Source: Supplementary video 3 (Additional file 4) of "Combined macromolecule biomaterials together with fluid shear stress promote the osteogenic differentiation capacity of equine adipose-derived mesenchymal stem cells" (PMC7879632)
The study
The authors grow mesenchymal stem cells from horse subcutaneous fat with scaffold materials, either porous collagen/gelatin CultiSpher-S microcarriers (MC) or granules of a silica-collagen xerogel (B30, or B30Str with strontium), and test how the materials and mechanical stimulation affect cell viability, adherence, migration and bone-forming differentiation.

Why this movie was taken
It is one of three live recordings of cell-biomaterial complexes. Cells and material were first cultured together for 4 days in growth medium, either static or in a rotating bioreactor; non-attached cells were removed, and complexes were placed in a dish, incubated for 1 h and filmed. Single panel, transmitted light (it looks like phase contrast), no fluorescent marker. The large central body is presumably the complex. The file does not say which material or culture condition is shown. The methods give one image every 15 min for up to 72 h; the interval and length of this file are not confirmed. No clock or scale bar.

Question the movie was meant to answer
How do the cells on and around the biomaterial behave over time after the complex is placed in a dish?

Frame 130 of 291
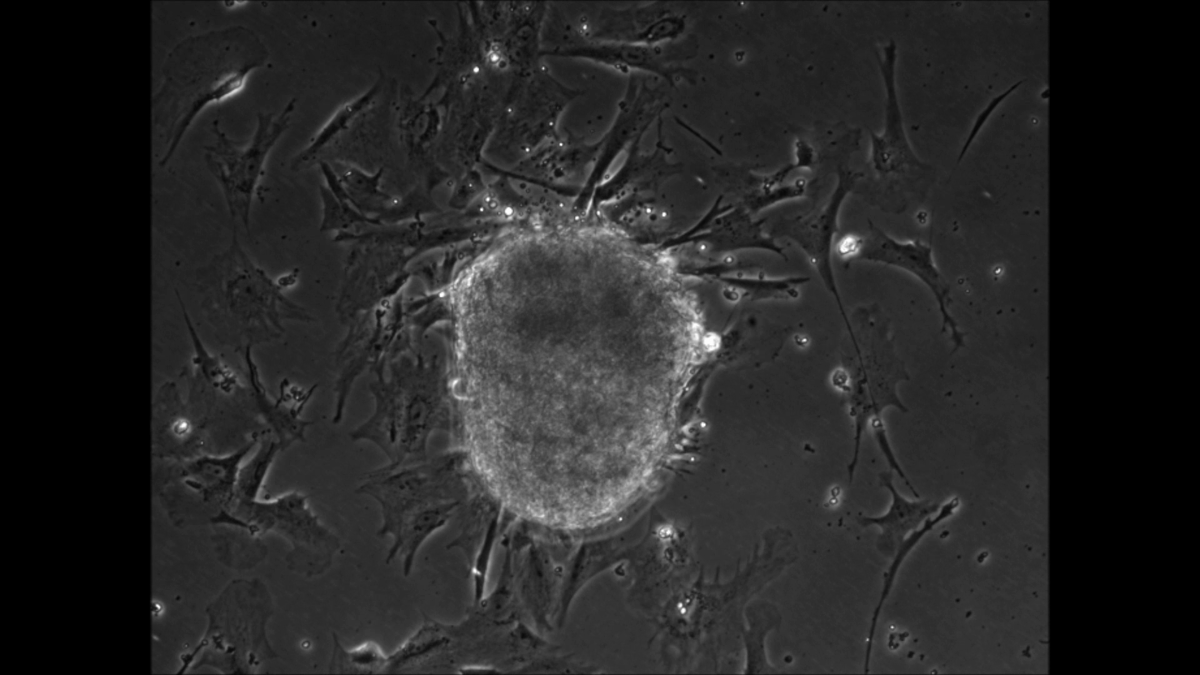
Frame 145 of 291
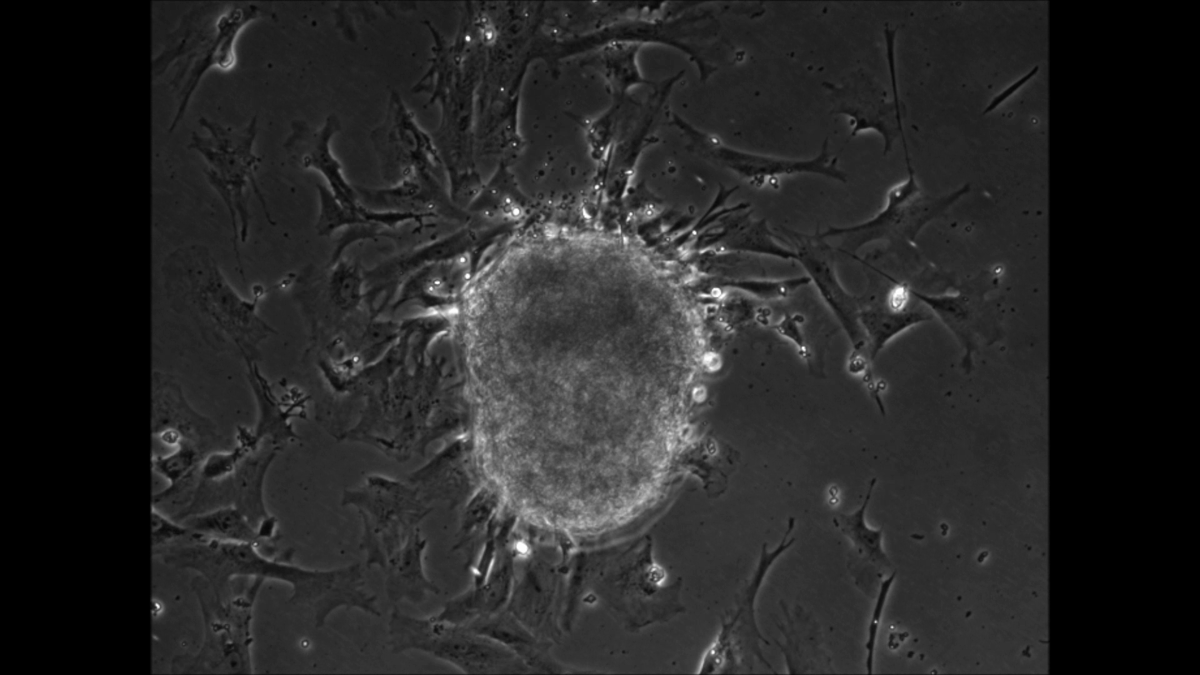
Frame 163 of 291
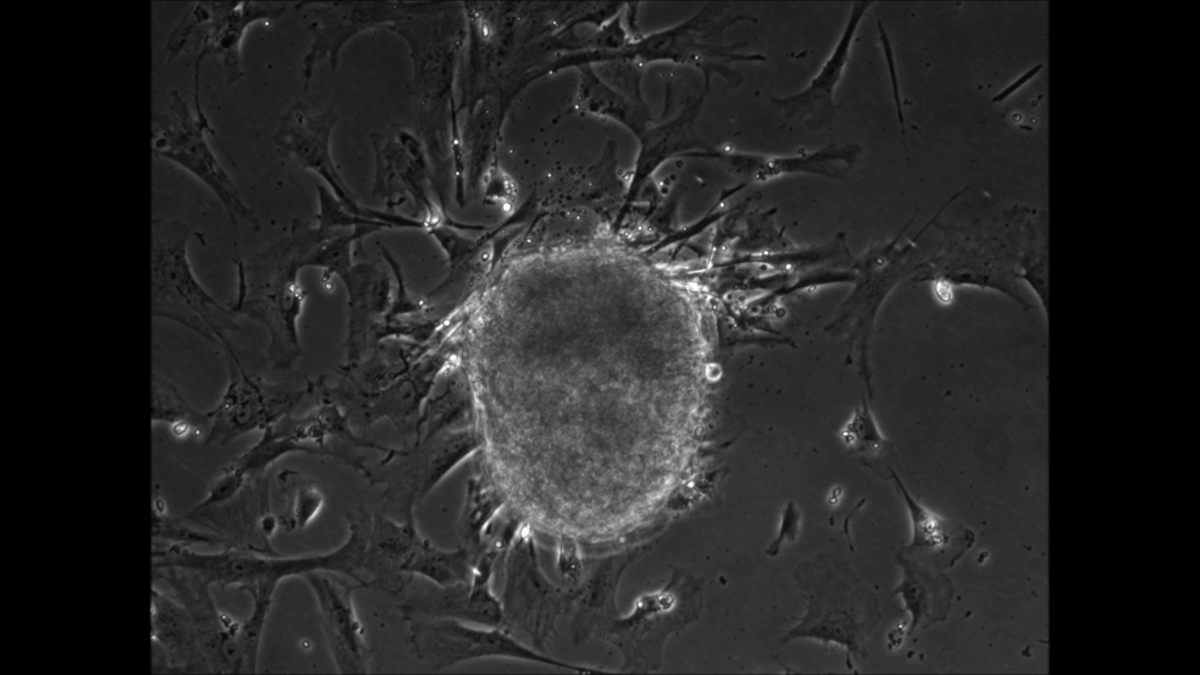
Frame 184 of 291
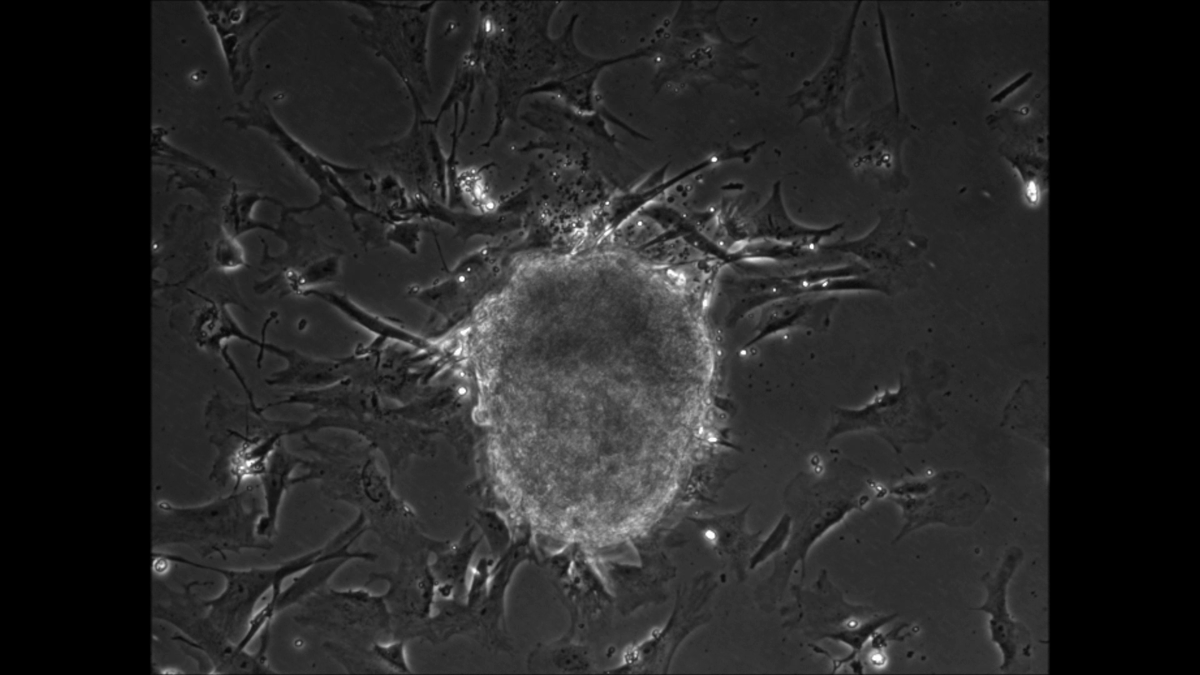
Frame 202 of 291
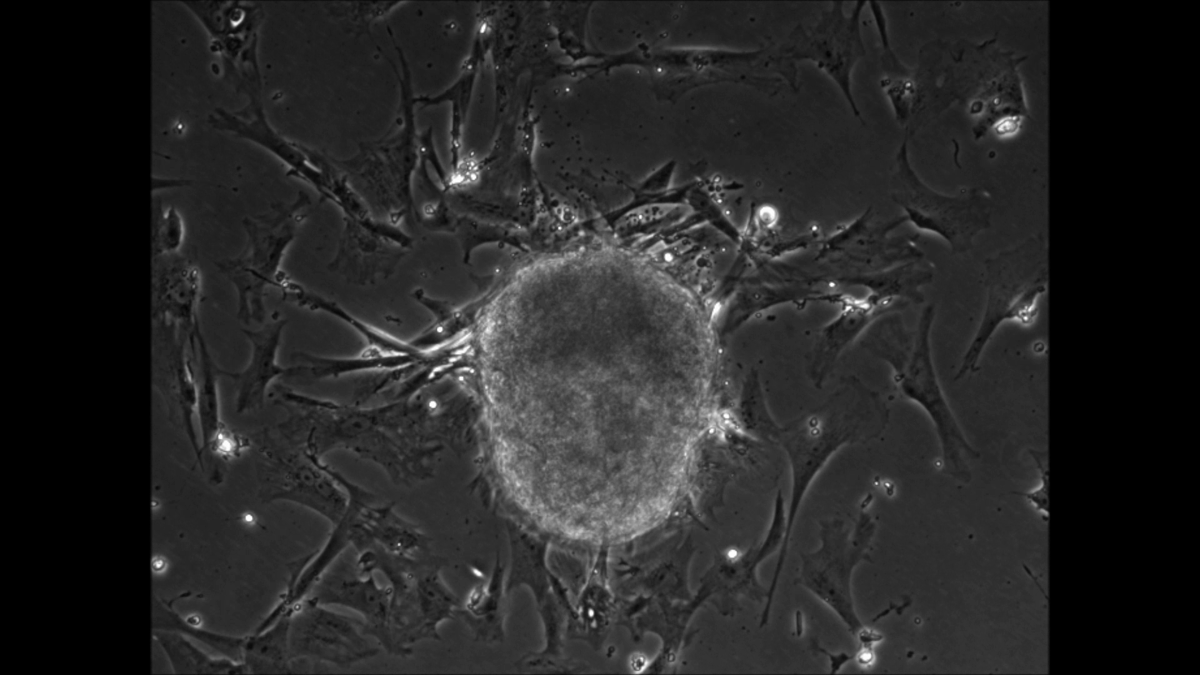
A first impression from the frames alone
The cell-covered particle travels sideways by about a third of its own width. Seen: the particle moves toward its right flank and slightly toward its crown, mostly after about frame 109. The notes record that specks on the dish stay fixed and that the interior texture moves together, which argues against stage drift and much rolling. Established: stem cells can exert actomyosin traction through adhesions. Inference: attached cells, possibly including hidden cells beneath, collectively drag or walk a body far larger than one cell. The background treats the material as a passive substrate. If material moves under cell load, cell migration measured relative to the scaffold is biased.

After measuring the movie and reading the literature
Stem cells slowly haul their scaffold bead along
One scaffold particle, far larger than a cell and surrounded by horse fat stem cells, slides about a third of its own width across the dish in the second half of the film, most likely because attached cells move it, though no cell-free control was filmed.

In the one particle filmed here, the movement is real. Its surface texture travels 85 px right and ends 11 px higher between frames 1 and 289; its right outline moves 96 px, about a third of the 270 px width. Dish specks drift 1.5 px, and late on 0 of 42 matched specks move with it. The path bends, first right and down, then right and up, with about ten degrees of in-plane turning. Texture is retained at intermediate lags but matches weakly over the whole film, so some rolling or tilting remains possible.

The tests that would settle the cause do not exist in these files: no cell-free, fixed or myosin-inhibited particle, no force map, no view beneath. What follows is the best reading.

Additional file 3 is the earlier part of the same recording. With fewer cells around it the particle averages 0.22 px per image; later it moves at 1-2.4. I first counted the parallel rise of speed and cell cover as support. It is a shared time trend: r=0.81 becomes -0.15 after detrending.

The main support is one second particle, in Additional file 2. It shifts about 2 px through image 146, then jumps about 7 px toward the neighbouring cell mass while 273 of 274 dish specks stay put. A cell process was already at its corner by image 132, so motion follows contact with a delay of at least 16 stored images, and the particle also tilts. Contact may be needed but was not immediately enough.

A single step at frame 142 decays over three images and could be a released tether, but no break was seen and only one other step reached 4 px. Direction does not follow visible cover: the particle leaves a dense left bundle, and vertical motion correlates negatively with cover. So I hold cell-generated force at about 80%, net pulling at about 60%. Actomyosin, hidden cells and 'walking' are untested.

The paper describes radial outgrowth and area of the complex; no text or figure seen (Figs 1, 2, supplement) mentions particle movement. Because area is measured, the suggested bias is small. Nearest known work is PMC13248798, where fibroblasts translate and rotate gelatin microgels; amoebae also haul large objects collectively (PMC6364505). What remains new is one large carrier moved among its own outgrowing horse stem cells: a modest case of a known kind.

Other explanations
1. Stage drift or field shift: excluded in both recordings. Under 1%.
2. Passive drift by tilt, convection or handling: about 12%. Against: the Additional file 2 particle is nearly still for 146 images, the main particle is nearly still through Additional file 3, and its path changes direction. For: no cell-free particle beside this one, and the 'still' particle is in another field and probably another material.
3. Pushing by crowded cells, or one-sided loss of adhesion: about 20% as the main cause; still cell-driven, and fits motion away from the left bundle.
4. Rolling or tipping as the main motion: about 6%; as a minor part, perhaps 25% (edge excess, weak full-span match).
5. Shape change instead of travel: unlikely as the main cause, about 1%, since left and right edges move the same way.

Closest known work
PMC13248798 (opened, passages; 2026, 'Cellular Snowballing') is the nearest. Fibroblasts with gelatin-methacryloyl microgels in a dish: as a cell migrates from substrate to microgel, its adhesion and contractility drive translation and rotation of the aggregate; trajectories are tracked. Same: dish-attached mammalian cells move particles larger than a cell. Left as new: a single large carrier moved by its own outgrowing equine fat MSCs, with a nearly still period first.

PMC6364505 (opened, passages; 2018): Dictyostelium; beads stationary until touched; groups of cells move 100-250 um objects more than ten times cell size. Same: contact-dependent, collective transport. Differs: amoebae, chemotactic streaming.

Spontaneous migration of whole adherent aggregates is a lead from memory; searches did not return it.

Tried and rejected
Withdrawn after the check: speed-coverage correlation (detrended r=-0.15), and 'moves as soon as it is touched' for Additional file 2 (lag of at least 16 stored images). Attraction to the most cell-covered side: not supported. Segmentation centroid rejected because cells enter the mask. First speck test gave search-border hits; redone. A check returned no output; redone. Additional file 3 rejected as a replicate. Full-span texture match too weak alone. The small particle in Additional file 2 cannot be tracked from one template after it turns (r<0.4); frame-to-frame steps used for onset. The large mass there also shifts (bright-region centroid x 507 to 407) but spreads and changes shape, so it is not counted as transport.

